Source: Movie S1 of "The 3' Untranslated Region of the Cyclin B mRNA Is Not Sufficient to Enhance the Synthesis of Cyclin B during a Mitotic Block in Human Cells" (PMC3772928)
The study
The authors build a double-tagged cyclin B reporter to follow its synthesis and degradation at the same time in single living cells, and use it to test whether the 3' untranslated region of the human cyclin B mRNA affects cyclin B synthesis during a mitotic block.

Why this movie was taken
It is part of the basic description of the reporter. U2Os cells stably express cyclin B fused to YFP and a SNAP tag, plus histone H2B-mCherry. Green is YFP (all reporter protein); blue is BG430, a SNAP dye given as a pulse and washed out before imaging, so it marks only reporter already present at labelling; green and blue together look turquoise; red is H2B-mCherry (chromosomes). One overlay panel, following two labelled cells. No spindle poison is mentioned for this movie; whether the construct carries a 3'UTR is not stated. Widefield, 20x objective, one frame every 4 or 6 min (which is not stated); no clock or scale bar.

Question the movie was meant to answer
How do the total and pre-labelled cyclin B reporter signals change over the cell cycle in individual cells?

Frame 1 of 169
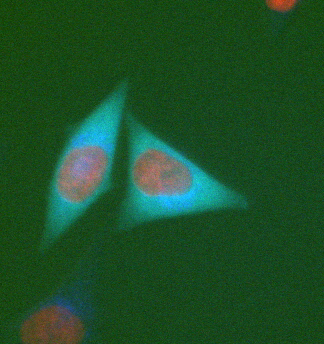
Both central cells are in interphase and hold a store of cyclin B in the cytoplasm: their H2B-mCherry chromatin fills smooth, intact oval nuclei, while YFP and BG430 overlap throughout the spread cell bodies and are much weaker over the nuclei. That fits cyclin B1 in other human cells, where nuclear export keeps it cytoplasmic until prophase. Cyclin B activates Cdk1. It normally accumulates through S and G2, enters the nucleus just before the envelope breaks down, and is destroyed from metaphase, once the spindle checkpoint is satisfied and APC/C-Cdc20 ubiquitinates it, so that the cell can exit mitosis.

The level of any protein reflects synthesis minus destruction, and the two tags separate these. YFP reports the whole pool, whereas the pulsed SNAP dye marks only molecules made before labelling, so YFP rising over a steady dye signal would mean new synthesis, and loss of both would mean degradation. The strong reporter suggests that these cells are probably in S or G2, though expression level alone cannot date them.

The neighbour at the lower edge has almost no YFP yet shows dye beside its nucleus. Some perinuclear BG430, including the dye-rich patches in the two bright cells, is therefore probably retained dye unrelated to cyclin B.

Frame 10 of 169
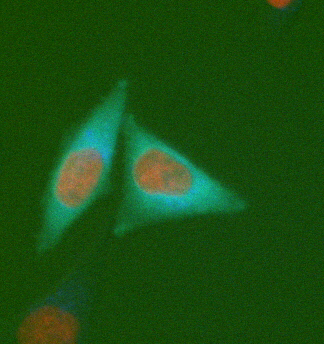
Both cells stay in interphase and keep cyclin B out of the nucleus: after nine intervals (36 or 54 min) the H2B-mCherry chromatin is still uncondensed in smooth oval nuclei, and YFP remains mainly cytoplasmic. The total pool shows no clear rise or fall, while BG430 weakens, so the cytoplasm shifts toward YFP.

Replacement of old, labelled cyclin B by new unlabelled protein would give this pattern, since slow turnover can hold the total steady. The evidence is weak, though, because BG430 also dims in the cell-free background and around the nucleus of the YFP-poor neighbour. Much of the early loss is therefore probably free dye leaving the cells, bleaching, or a drop in background, rather than proteolysis.

In the narrower cell, the dye-rich patch that overlay the nucleus now lies mostly at its edge as the nucleus shifts. That fits dye held in a perinuclear compartment above the nucleus in widefield, not cyclin B inside it.

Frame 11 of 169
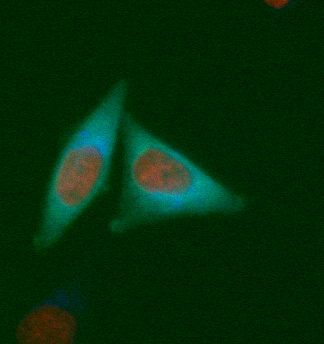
Both cells remain in interphase and keep cyclin B cytoplasmic. Their H2B-mCherry chromatin is uncondensed in intact nuclei with darker, probably nucleolar, areas, and neither cell is rounding up. The corners of the wider cell reshape slightly, as expected of an adherent interphase cell.

Cyclin B is not being destroyed here, although the cells look dimmer. The cell-free background drops by about half within one 4 or 6 min interval, whereas cellular YFP above that background stays within about 2%, so an offset or display change probably explains the step. H2B-mCherry dims a little too, even in the YFP-poor neighbour, which proteolysis of cyclin B would not cause.

The cytoplasm's apparent gain in BG430 relative to YFP is part of the same change: BG430 above background is, if anything, lower in this frame, while its own background is almost at zero. The earlier slow weakening of dye against a steady total pool therefore still stands, with dye loss, bleaching and turnover all possible.

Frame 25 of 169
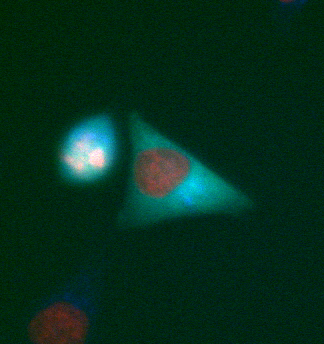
The narrower cell enters mitosis and passes from prophase to prometaphase in two intervals (8 or 12 min). One interval ago it imported cyclin B: nuclear YFP more than doubled to well above the cytoplasm, which lost some, while the nucleus was still bounded, its chromatin grew coarser and the cell began to retract. Now it has rounded up, its H2B-mCherry chromatin is packed into uneven bright clumps, and YFP fills the cell without a nuclear boundary, so the envelope has broken down. In other human cells cyclin B1 likewise enters the nucleus just before envelope breakdown (PMC3594322), which fits Cdk1 activation here.

A small reporter-bright spot lay in a notch of the nucleus just before import and is probably cyclin B at a centrosome. BG430 entered the nucleus too, so pre-labelled molecules move with the rest of the pool.

The brightness jump is not a burst of synthesis: YFP summed over the two cells barely changes as this cell rounds and thickens. During the preceding interphase that total rose by roughly a tenth without a lasting BG430 rise, which suggests slow net synthesis, but the neighbour's H2B brightened similarly, so the evidence is weak. No bulk destruction is visible yet.

The wider cell stays in interphase, with cyclin B cytoplasmic and concentrated beside its nucleus.

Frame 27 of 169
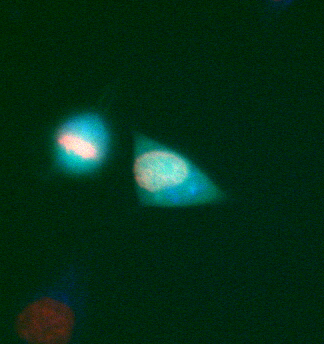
The wider cell enters prophase: within the last interval (4 or 6 min) it imports cyclin B until nuclear YFP, which triples, exceeds cytoplasmic YFP, while its edges retract. The smooth nuclear outline suggests that the envelope is still intact. In other human cells, active cyclin B1-Cdk1 promotes its own import and triggers rounding, so activation has probably just begun. Reporter-bright spots beside the nucleus one interval earlier are probably cyclin B at centrosomes.

BG430 rises in the nucleus too, so pre-labelled molecules move in with the pool; this is relocation, not a burst of synthesis, and the cell's total YFP does not rise. The perinuclear patches stay behind and look dye-rich as cytoplasmic YFP falls, supporting retained dye.

The narrower cell, three intervals ahead, gathered its prometaphase clumps into a compact plate within one interval and holds it now. It keeps both cyclin B signals high at metaphase, so APC/C-driven destruction is not yet evident, and thin retraction fibres probably still anchor it.

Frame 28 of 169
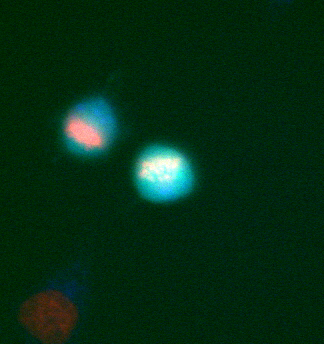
The narrower cell has begun destroying cyclin B while still in metaphase: within one interval (4 or 6 min) YFP falls sharply throughout the cell, yet the H2B-mCherry plate stays bright and unsplit. Dimmer illumination cannot explain this, because the other cell brightens in the same frame. The timing fits the spindle checkpoint being satisfied and APC/C-Cdc20 switching on, which in other human cells lowers Cdk1 activity ahead of anaphase. BG430 dims too, as expected if old and new molecules are degraded alike, but less than YFP. The residue, strongest on one side of the plate, is probably retained dye, perhaps with dye-bearing fragments left by proteolysis.

The wider cell has gone from prophase to prometaphase: it has rounded up, its chromatin is condensed into clumps, and cyclin B now fills the whole cell with no nuclear boundary, so the envelope has broken down. Its cyclin B remains high, consistent with an active checkpoint over unaligned chromosomes; the brightening mostly reflects a thicker cell. Destruction therefore follows each cell's own mitotic progress.

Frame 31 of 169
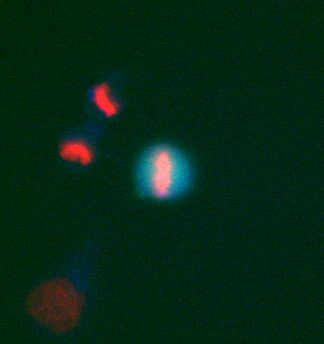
The narrower cell has left mitosis: it eliminated most of its cyclin B, then separated its chromosomes. One interval after the first metaphase fall, whole-cell YFP was down to about a fifth of its metaphase level, while the chromatin was still one broad mass (a tilted plate or very early anaphase). An interval later about a tenth remained and two sister sets stood apart; they are now compact and curved, as in late anaphase or telophase. Loss of Cdk1 activity probably permits these exit steps. Faint BG430 outlines two rounded bodies joined at a narrow waist, so the cleavage furrow has already cut deeply. BG430 fell almost as far, to roughly 15%, so most signal in the mitotic cell was on cyclin B; the brighter specks between and beside the sister sets fit retained dye.

The wider cell now repeats the sequence. It aligned its plate within one interval and held cyclin B high for another, then lost over a third of its YFP in one interval with the plate unsplit. The neighbour's H2B is steady, which argues against dimmer illumination. In both cells about four intervals (16 or 24 min) separate nuclear import from this fall. Degradation thus precedes visible separation, probably through APC/C-Cdc20.

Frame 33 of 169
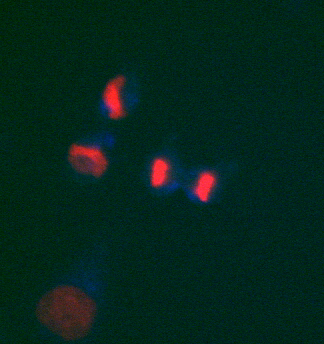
The wider cell completes its cyclin B destruction and exits mitosis. Within one interval (4 or 6 min) of the metaphase fall, YFP is down to about a fifth of its metaphase level and the sister chromosomes have begun to part. One interval later less than a tenth remains and they form two compact, well-separated sets. Faint BG430 outlines two rounded bodies meeting at a narrow waist, so the furrow has cut deeply, though these signals cannot show whether abscission is complete. As Cdk1 activity falls, spindle elongation and actomyosin contraction probably drive these steps.

BG430 falls together with YFP again, as expected if old and new cyclin B are degraded alike, but here about a quarter of it survives. The small dye patches, mostly on the sides of the daughters facing each other, carry no matching YFP and fit retained dye; dye-bearing fragments of degraded reporter could add to the diffuse part.

The earlier pair progresses through telophase: its chromatin spreads into a crescent and a larger cup with a dimmer centre, consistent with decondensation and nuclear reassembly. Neither pair visibly rebuilds cyclin B yet, probably because APC/C, by now likely with Cdh1, remains active.

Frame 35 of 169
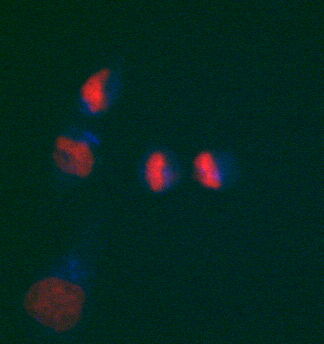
All four daughters are rebuilding interphase nuclei while keeping cyclin B too low to see. In the later pair, the compact chromosome rods of two intervals ago (8 or 12 min) have become broader, curved, dimmer masses. The older pair is further along: its crescent has thickened, and the other nucleus's hollow is filling in as its H2B-mCherry becomes fainter and more even. The neighbour's H2B changes little, so this is mainly chromatin spreading, consistent with decondensation as phosphatases reverse Cdk1 phosphorylation and nuclear envelopes re-form.

The later daughters now look like separate bodies without the visible waist, so cytokinesis has advanced, though a thin midbody bridge could be too faint to see. One daughter's dye patch now lies mainly away from its sister, probably through rotation of the cell or its contents.

YFP stays near background, so new cyclin B is either not being made in quantity or, probably, is destroyed by persistent APC/C-Cdh1. The surviving BG430 without YFP still fits retained dye.

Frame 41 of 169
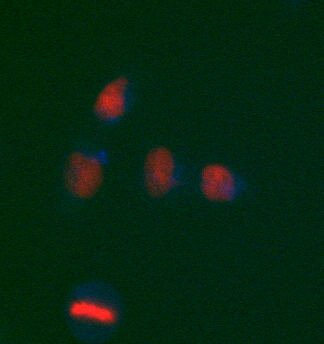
The YFP-poor neighbour enters mitosis and reaches metaphase, driven presumably by its endogenous, untagged cyclin B, since no reporter becomes visible. Its nucleus shrinks slightly and turns grainier, as in prophase. One interval later the chromosomes are condensed in a horseshoe around the dye-rich area, probably where the spindle is forming. They form a plate by the next interval and remain unsplit for two more, while the plate swings, probably as the spindle rotates. Reaching metaphase this fast resembles the reporter-expressing cells, so the reporter does not obviously delay alignment.

The neighbour's perinuclear BG430 becomes diffuse as it rounds, without YFP. This strengthens the case for retained dye, perhaps in membranes that disperse in mitosis.

The four daughters continue into early G1: their nuclei round out or enlarge and H2B-mCherry becomes dimmer and more even, with the hollow nucleus now filled. Cyclin B YFP stays near background, consistent with persistent APC/C-Cdh1 or little synthesis. Background BG430 also falls, so slight dye dimming here does not show proteolysis.

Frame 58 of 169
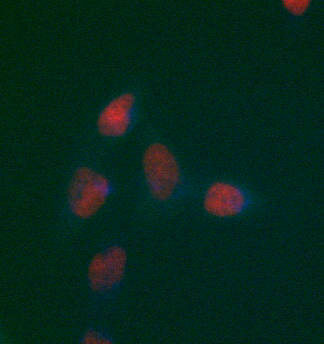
The four reporter daughters remain in G1-like interphase and begin to rebuild cyclin B. Residual YFP is lowest early in these 17 intervals (68 or 102 min); from roughly the ninth interval, about 75 or 115 min after anaphase, it climbs steadily in all four and ends at about twice its low point. The YFP background is steady and the YFP-poor neighbour shows no rise, so this is reporter rather than autofluorescence. It fits low-level synthesis beginning to outpace destruction as APC/C-Cdh1 weakens, or simply slow synthesis against persisting degradation. BG430 does not increase with it, as expected of newly made, unlabelled protein. The haze still covers nuclei and cytoplasm almost evenly in this thick optical view, so it does not yet show nuclear exclusion; the chromatin is smooth and uncondensed.

The YFP-poor neighbour completes chromosome segregation quickly: within two intervals (8 or 12 min) its metaphase plate has become two separated sets, and about three intervals later its visible daughter has a broad, dim nucleus, followed by only slow reshaping. Its BG430, diffuse at metaphase, lies beside or over the re-formed nuclei without comparable YFP, supporting retained dye in a compartment that disperses and reassembles around mitosis.

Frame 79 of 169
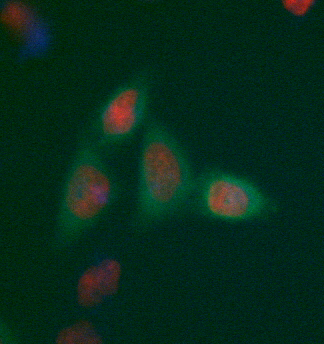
The four daughters are now clearly rebuilding cyclin B: over 21 intervals (84 or 126 min) the faint haze becomes a distinct YFP signal, and whole-cell YFP increases three- to fivefold in each of them. The compact daughter looks brightest, but its total is only about a tenth above its sister's, so most of the difference is its thicker, less spread body. The YFP-poor neighbour and the cell-free background show no matching rise. BG430 gains far less than YFP, with discrete patches remaining beside or over some nuclei, so the returning pool is mostly new protein. The small diffuse BG430 increase in the brighter cells may be YFP leaking into that channel, or leftover dye binding new SNAP tags.

Synthesis must now exceed destruction, probably because APC/C-Cdh1 is weakening toward S phase; in mammalian cells Cdh1 keeps cyclin B low in G1 until other CDKs inactivate it (PMC10911285). More mRNA or translation could also contribute, and a constitutive promoter would make this rise differ from endogenous cyclin B.

Nuclear exclusion becomes visible during this interval: the smooth, uncondensed nuclei end poorer in YFP than the cytoplasm around them, and nothing suggests mitotic entry.

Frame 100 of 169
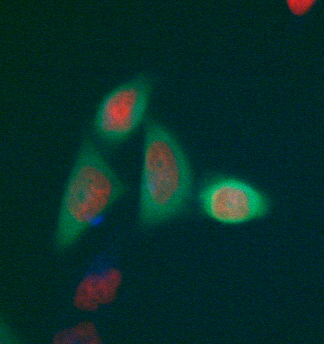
The four daughters keep accumulating cyclin B in the cytoplasm. Over 21 intervals (84 or 126 min) whole-cell YFP rises by about two thirds to three quarters in each of them, while the YFP-poor neighbour stays dark. Such a smooth climb fits steady synthesis outpacing weakened destruction. In other human cells, APC/C-Cdh1 is switched off near the G1/S transition, but no marker here dates that step. The compact daughter still holds only about a fifth more than its sister in total; its greater brightness mostly reflects its shape.

BG430 now rises too in all four, by about a third to two fifths after the swinging background is removed, and it follows the cell bodies rather than the old patches. Old protein cannot be made again, so YFP probably leaks into this channel, or leftover dye labels new SNAP tags; the BG430 signal can no longer be read simply as pre-labelled cyclin B. In one daughter, the distinct patch that overlay the nucleus becomes compact and moves to its edge without matching YFP, further supporting dye retained in a mobile cytoplasmic compartment.

All four nuclei remain uncondensed and poorer in YFP than the cytoplasm. The paler nucleus of the compact daughter probably reflects bright cytoplasm above and below it in widefield, rather than prophase-like import, since the cell neither condenses its chromatin nor rounds up.

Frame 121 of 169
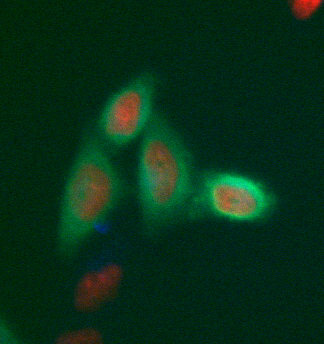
The four daughters stay in interphase and go on accumulating cyclin B in the cytoplasm: whole-cell YFP rises by about a quarter to a third in each over these 21 intervals (84 or 126 min), against a steady YFP background and a dark YFP-poor neighbour. The gain is slower than in the previous stretch, so synthesis still exceeds destruction, but the two are probably drawing closer. BG430 rises diffusely in the same cells and in similar proportion, which again looks like YFP leak or leftover dye on new tags rather than old cyclin B.

The compact daughter shows thin, ragged YFP-bearing margins reaching toward its neighbour. These are probably lamellae or ruffles formed by actin-driven spreading. They fade and reappear about every 13 intervals (52 or 78 min), in step with the slow swing of the BG430 background, so a cyclic focus drift probably reveals and hides them.

That daughter's nucleus now stands out more clearly from the cytoplasm, with a darker, probably nucleolar, area. This supports my view that its earlier pallor came from overlying cytoplasm rather than cyclin B import. No daughter condenses its chromatin or rounds up, so none is entering mitosis.

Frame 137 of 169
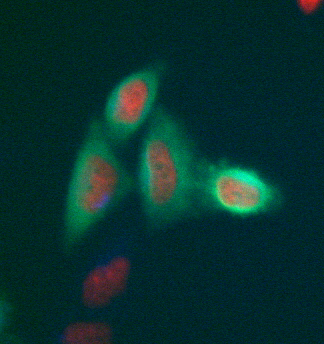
The four daughters remain in interphase and are still building up cytoplasmic cyclin B: whole-cell YFP rises by about 12 to 18% in each over these 16 intervals (64 or 96 min), while the YFP-poor neighbour stays dark. Accumulation is slower relative to the growing pool but has not stopped, so synthesis still exceeds destruction. Together the four now hold more reporter than their two mothers had at mitotic entry. They are about 7 or 10.5 h past anaphase, so they are probably in late G1 or S phase, but no marker here dates them. Their chromatin stays uncondensed, no nucleus fills with YFP and no cell rounds up.

The daughter beside the compact one bends its nucleus into a deeper bean shape midway and then partly relaxes it; the concave side faces cytoplasm bright in BG430, perhaps the centrosome and Golgi region. In the daughter nearest the YFP-poor neighbour, the BG430 patch moves from beyond the nucleus to overlap its edge, with some back-and-forth and no matching YFP, as expected of dye in a mobile cytoplasmic compartment.

The compact daughter's ragged margin smooths, then returns, and the upper daughter's edge roughens briefly too. Some ruffling is possible, but the recurring focus drift would reveal both edges together.

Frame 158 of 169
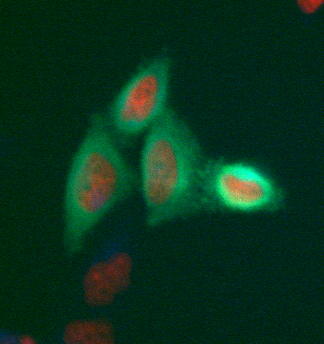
The four daughters stay in interphase, now about 8.5 or 12.7 h past anaphase, and still exclude their growing cyclin B pool from the nucleus. Whole-cell YFP rises by only about 9 to 15% in each over these 21 intervals (84 or 126 min), the slowest climb so far, so destruction or dilution by a constant turnover is probably catching up with synthesis; bleaching could also flatten the curve. No cell rounds up, and no chromatin condenses.

Two nuclei change shape in opposite ways. The compact daughter's nucleus becomes indented beneath its brightest YFP cytoplasm, most clearly late on. Organelles around the centrosome, or cytoskeletal forces, probably press there; the strong YFP may simply mark thick cytoplasm. The daughter beside it loses its bean-shaped nucleus, which becomes oval and slightly paler, more likely from YFP above and below it than from import.

Ragged margins sharpen on several cells together in the latest frame, favouring a focus shift that reveals existing protrusions over synchronous ruffling. The BG430 patch near the YFP-poor neighbour ends more diffuse over the nucleus, perhaps for the same reason, so its fading does not show proteolysis.

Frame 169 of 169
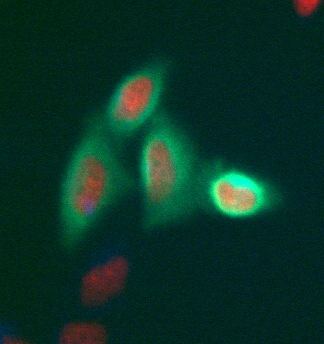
The four daughters end the movie in interphase, about 9.2 or 13.8 h past anaphase, with their rebuilt cyclin B still mainly cytoplasmic and still increasing: whole-cell YFP gains roughly another 5 to 10% in each over these 11 intervals (44 or 66 min). Each daughter now holds about 60 to 85% of its mother's level at mitotic entry. The compact daughter's brightest cytoplasm is partly saturated, so its gain is a minimum. None rounds up or condenses its chromatin, so a second round of destruction is not recorded.

That daughter's nucleus progressively deepens its indentation into a kidney shape around the YFP-rich cytoplasm. The persistent notch fits pressure from a centrosome-Golgi region or the cytoskeleton. Its chromatin looks paler, but brighter surrounding cytoplasm argues for out-of-focus YFP rather than prophase import.

In the daughter nearest the YFP-poor neighbour, the nucleus narrows and the BG430 patch becomes compact again at its edge, so its earlier diffuseness was not loss of labelled protein. Fine protrusions beside the compact daughter change shape, suggesting real ruffling, then blur as several cell edges soften together, probably through defocus.

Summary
Cyclin B rises when synthesis exceeds destruction, and it falls when APC/C targets it for proteolysis. Times below are for 4 or 6 min frames. Two interphase cells start with a labelled, cytoplasmic pool. The narrower cell fills its nucleus with reporter at 1.5 or 2.3 h and is rounded in prometaphase one interval later; the wider one imports it at 1.7 or 2.6 h. Both keep cyclin B high until metaphase, begin losing it about four intervals (16 or 24 min) after import, at 1.8 or 2.7 h and 2.0 or 3.0 h, and lose about four fifths within two intervals (8 or 12 min). The fall starts before sister chromosomes visibly separate, as expected when checkpoint release activates APC/C-Cdc20. Four daughters rebuild nuclei with cyclin B near background, probably through APC/C-Cdh1. YFP turns upward at about 3.3 or 5 h, is clear by 5.2 or 7.8 h, and keeps rising in every daughter to the end at 11.2 or 16.8 h, though more slowly. The daughters end in interphase, with cyclin B mainly cytoplasmic and each at about 60 to 85% of its mother's level at mitotic entry.

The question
The movie answers this clearly for total cyclin B, and only partly for the pre-labelled pool. Both signals coexist in interphase (frame 1), enter the prophase nucleus together (frames 24 and 27), and fall together from metaphase (frames 28–33), so old and new molecules are apparently both destroyed. YFP then returns in the daughters, at first almost without BG430 (frames 46–79), showing new synthesis. Later BG430 rises diffusely with YFP (frames 79–169). Old protein cannot be remade, so YFP probably leaks into that channel, or leftover dye labels new tags; part of the mothers' BG430 may then be leak too. Before mitosis, turnover remains uncertain: BG430 weakens by frame 10 with YFP nearly steady, but dye also fades in the YFP-poor neighbour. No second mitosis is recorded, and a dye-free control and more cells are needed.

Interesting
1. Sister cells look very unequal, yet their totals are close: the wider cell's compact daughter is far brighter than its sister around the nucleus, but whole-cell YFP differs by only about 10 to 27% (frames 79–169), and the other pair differs by about a fifth. Cell shape therefore explains most of the contrast; a modest difference in synthesis, degradation or inheritance may remain. Confocal volume measurements and a second SNAP pulse, with a proteasome inhibitor, could separate these.

2. Cyclin B returns early, about 1.2 or 1.9 h after anaphase, and then climbs at a slowing rate without stopping. Either the daughters leave G1 quickly, or reporter synthesis outpaces APC/C-Cdh1; the slowing could be approach to steady state or bleaching. I am confident of the rise but not of cell-cycle stage. A PCNA or APC/C-Cdh1 sensor, Cdh1 depletion and endogenously tagged cyclin B would test this.

3. Dye-rich, YFP-poor patches persist near nuclei, and the YFP-poor neighbour's disperses in mitosis and returns. Dye is probably retained in Golgi or endolysosomes; I am fairly sure it is not intact reporter, less sure which organelle. Organelle markers and labelled SNAP-negative cells would test this.

